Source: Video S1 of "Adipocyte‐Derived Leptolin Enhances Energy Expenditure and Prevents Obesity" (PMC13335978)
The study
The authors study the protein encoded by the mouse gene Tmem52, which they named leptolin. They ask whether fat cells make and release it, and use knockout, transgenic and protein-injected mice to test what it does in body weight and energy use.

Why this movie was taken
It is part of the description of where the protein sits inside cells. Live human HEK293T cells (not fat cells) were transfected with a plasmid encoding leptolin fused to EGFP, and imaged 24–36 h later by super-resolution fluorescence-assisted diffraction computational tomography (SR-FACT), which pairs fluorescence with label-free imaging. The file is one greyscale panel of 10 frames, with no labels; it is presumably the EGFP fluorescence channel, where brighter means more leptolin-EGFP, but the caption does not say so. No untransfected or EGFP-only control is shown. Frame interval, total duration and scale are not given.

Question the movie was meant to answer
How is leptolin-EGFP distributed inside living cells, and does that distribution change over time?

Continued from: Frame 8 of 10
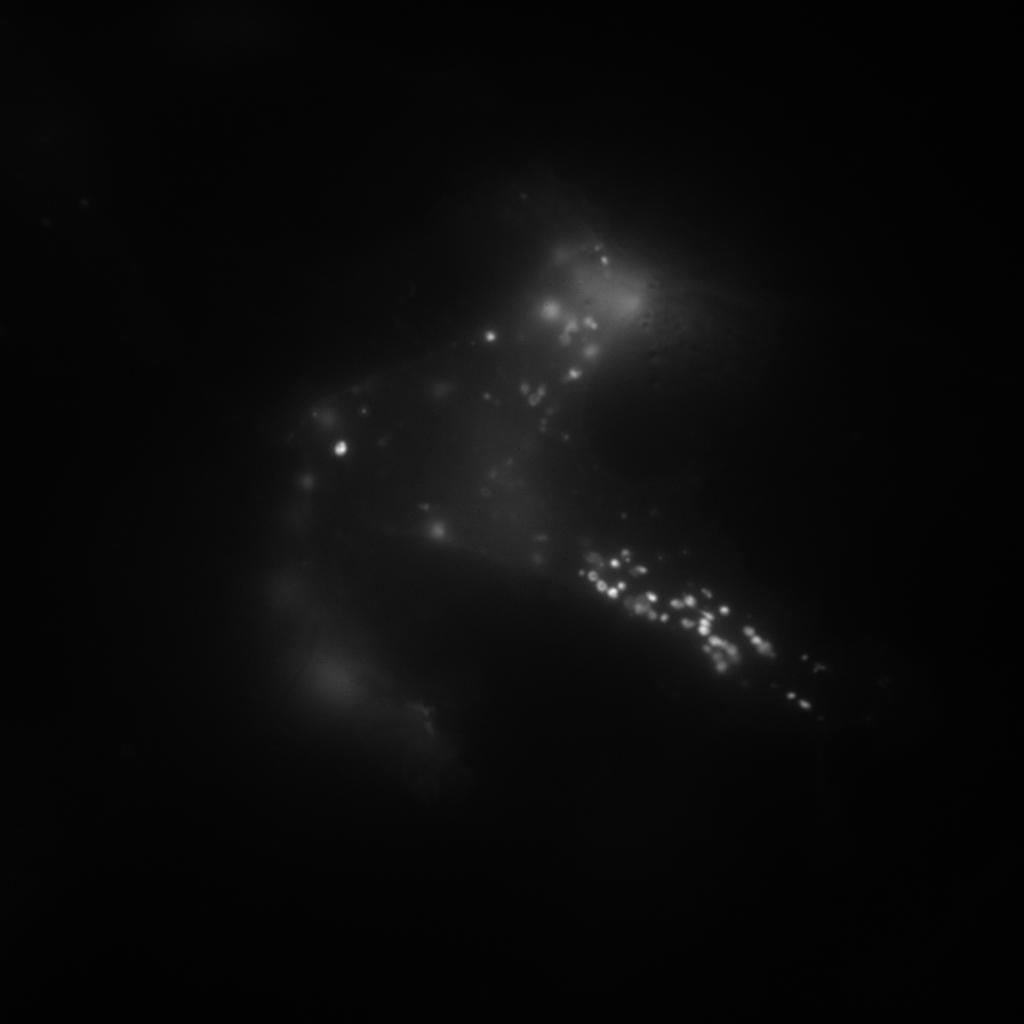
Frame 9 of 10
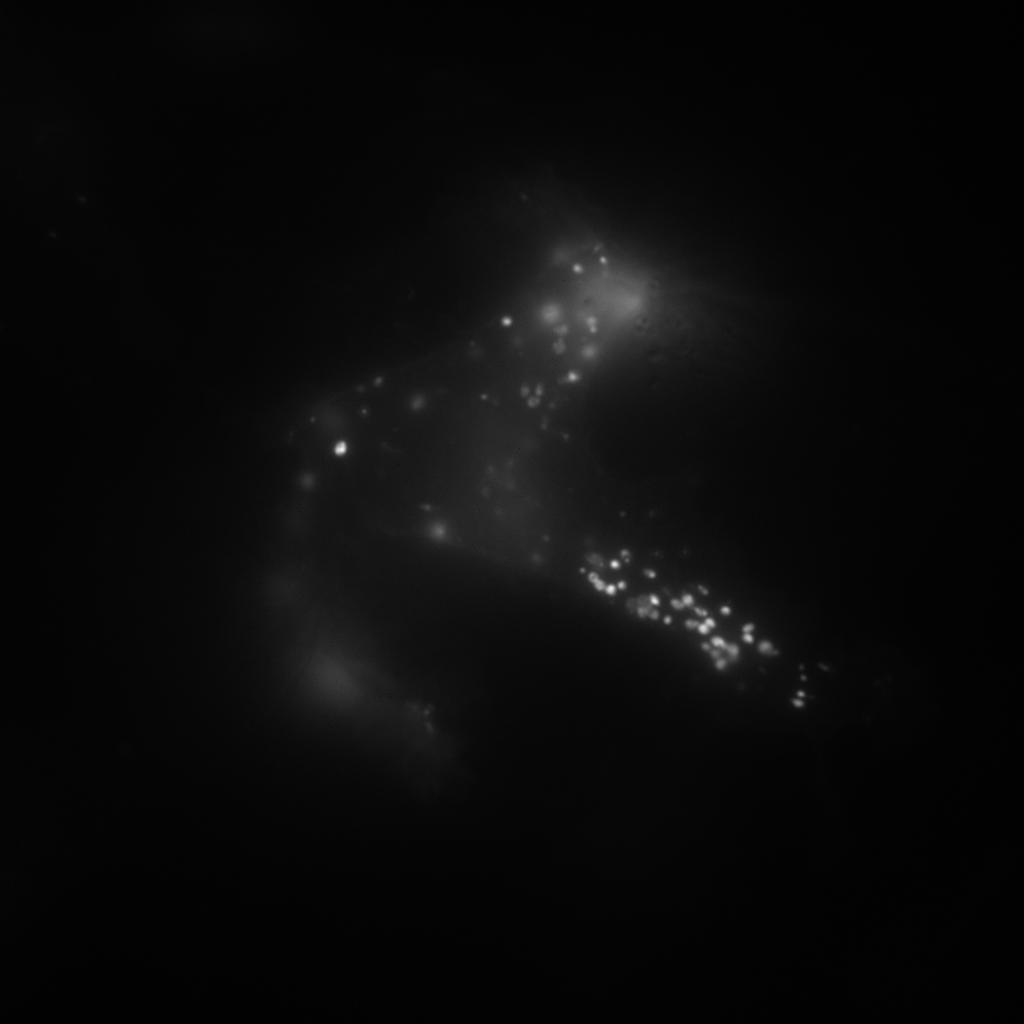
Two leptolin-EGFP compartments make long runs in opposing directions, so traffic is bidirectional. The hazy body takes its longest step so far toward the cell-body edge, on the same heading as before, and brightens as it comes into focus. Meanwhile the bright body near the upper border moves the other way, along the border toward the upper cluster. In other cells most organelles, lysosomes among them, move both ways on microtubules [PMC9452499], so this fits motor-driven transport but does not identify the compartment. Another bright body appears above the cluster, and small bright spots appear along the border near the cell-body edge, from unseen sources.

The rim pattern partly holds up. One body in the near-end row of the arm and the lowest member of the mid-cell trio still look like rings, which favours fusion protein in the limiting membrane. The row has closed up again and its second ring is harder to see, so overlap or focus still affects this reading.

In the outer arm, a row of three splits when its middle body moves back against the inner one. The outermost pair swings from lying along the arm to lying across it, still close together, which supports a lasting tether or shared confinement. Near the arm's base, the newly seen bright body and its dim companion shift outward together. No release is visible.

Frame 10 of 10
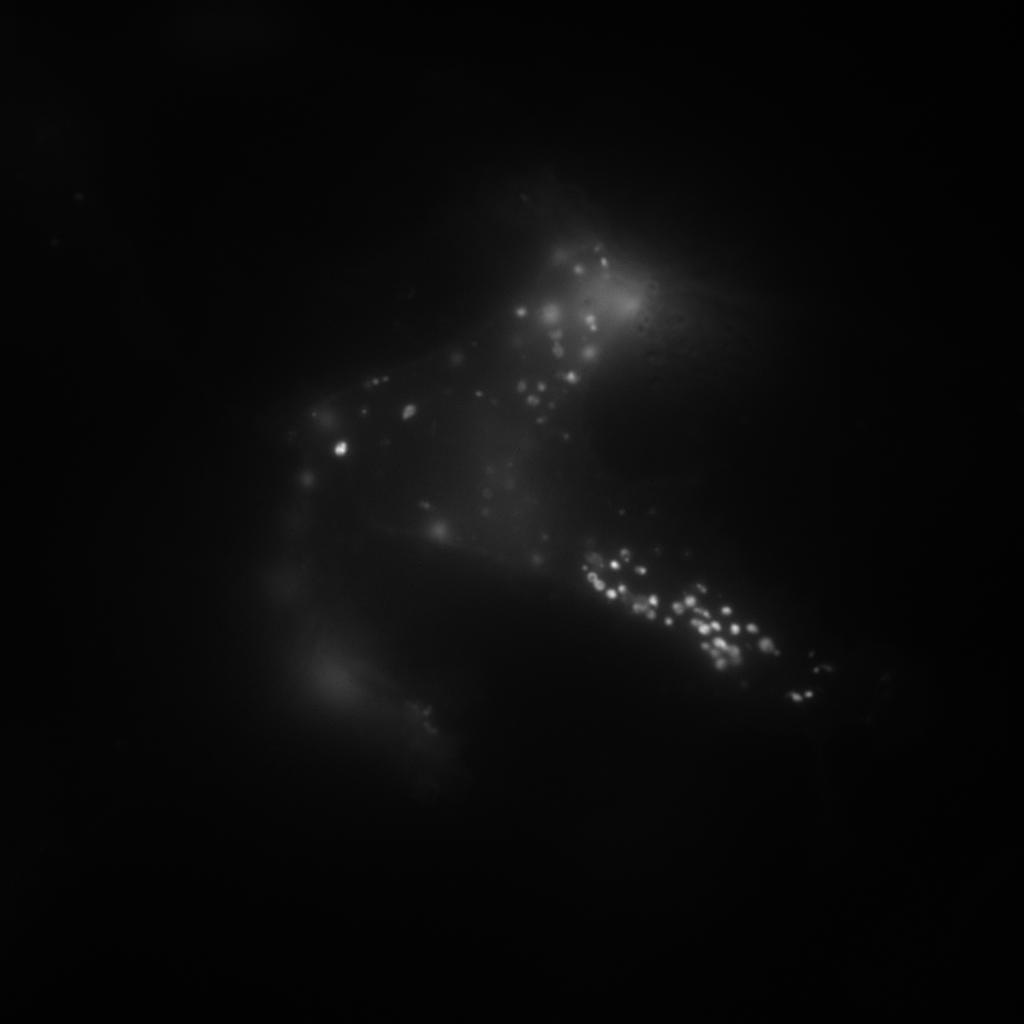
The leptolin-EGFP compartments keep moving both ways without relocating as a population. In the upper cell, the bright body continues along the border and nearly reaches the upper cluster. The hazy body advances again toward the cell-body edge and sharpens into a bright, elongated, uneven shape, probably adjoining vesicles; if it is one object throughout, it has kept roughly one heading for four intervals. Opposite runs of this length fit motor-driven transport. Small spots line up along the border near the cell-body edge, possibly following a track beside the membrane.

In the arm, the bright body and dim companion near the base step back together to where they first appeared, so their outward shift was not sustained, though their pairing was. The outermost pair keeps turning the same way, so its smaller member, long the inner one, is now the outer; they stay close, as a tether or shared confinement would allow. Another outer pair separates. At least one near-end body keeps its bright rim, supporting but not proving a limiting-membrane location.

Overall, this cell holds leptolin-EGFP in mobile, probably membrane-bound compartments whose local arrangement changes while the crowded arm persists. The diffuse pool and a stationary bright body have both dimmed by about a tenth since the start, which suggests bleaching rather than loss of protein. Without markers or visible release, secretory carriers and endolysosomes both remain possible.

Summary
This HEK293T cell holds leptolin-EGFP (assuming the signal is EGFP) in discrete, probably membrane-bound compartments above a weak diffuse pool, possibly in the ER or cytosol. No frame interval is given, so times are frame numbers. From frame 1 the compartments crowd a narrowing arm and are sparser in the cell body; that layout lasts to frame 10.

Within it, about half of the bodies barely move between frames, while a minority make directed runs. One blurred body runs along the upper cell edge (frames 1–4) and then stalls. A small spot leaves the crowded group and runs outward down the arm on one line (frames 3–7). A hazy body moves from the upper cell toward the cell-body edge and sharpens (frames 6–10), while a bright one runs along the border toward the upper cluster (8–10). Such persistence fits motors on microtubules, if each is one organelle throughout. Others reverse, jostle or stay anchored. Near-end neighbours in the arm overlap at frame 5 and reopen as a row at frame 6, so that contact was not stable fusion. Some compartments look rimmed, faintly at frame 5 and more clearly from frame 8, suggesting protein in the limiting membrane. Movement goes both ways, with no visible release or net relocation. The diffuse pool and a stationary bright body both dim by about a tenth, probably from bleaching.

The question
Partly. The movie shows clearly that leptolin-EGFP is punctate, unevenly placed and mobile: the crowded arm and scattered cell-body compartments appear in every frame, while local rearrangements are plain when frames 1, 3, 6, 8 and 10 are compared. The distribution therefore changes locally but not overall. It does not identify the compartments, because no organelle marker is shown; secretory carriers, endolysosomes and overexpression-driven accumulations all remain possible, and lysosomes also move both ways in other cells [PMC9452499]. It does not show secretion, and speeds cannot be measured without an interval and scale. One overexpressing cell, with no EGFP-only control shown, cannot establish what adipocytes do with native leptolin.

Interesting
1. Some compartments look like rings in the arm and mid-cell (faintly at frame 5, more clearly at 8–10). Leptolin may sit in their limiting membrane, or acid may quench EGFP, whose pKa is about 6 [PMC6032295], in the lumen. Confidence is low to moderate. Test with an acid-resistant tag, lumen neutralisation, LAMP1 and Rab markers, and protease protection to find which side carries the tag.

2. Compartments stay crowded in one arm while members change places and one spot runs out of the group (frames 1–10). The arm could be a site where organelles are retained or delivered, or simply a thinner, in-focus region. I am confident of the persistence, not the cause. Test with volumetric imaging, labelled microtubules and nocodazole, and compare many cells.

3. The outermost bright pair closes up, reopens and turns until its members have exchanged inner and outer places, yet stays close (frames 1–10). A tether, shared track or tight confinement could hold it; identity between frames is likely but not certain. Test with faster two-colour tracking, asking whether paired motion exceeds chance, and with correlative electron microscopy for contact sites.

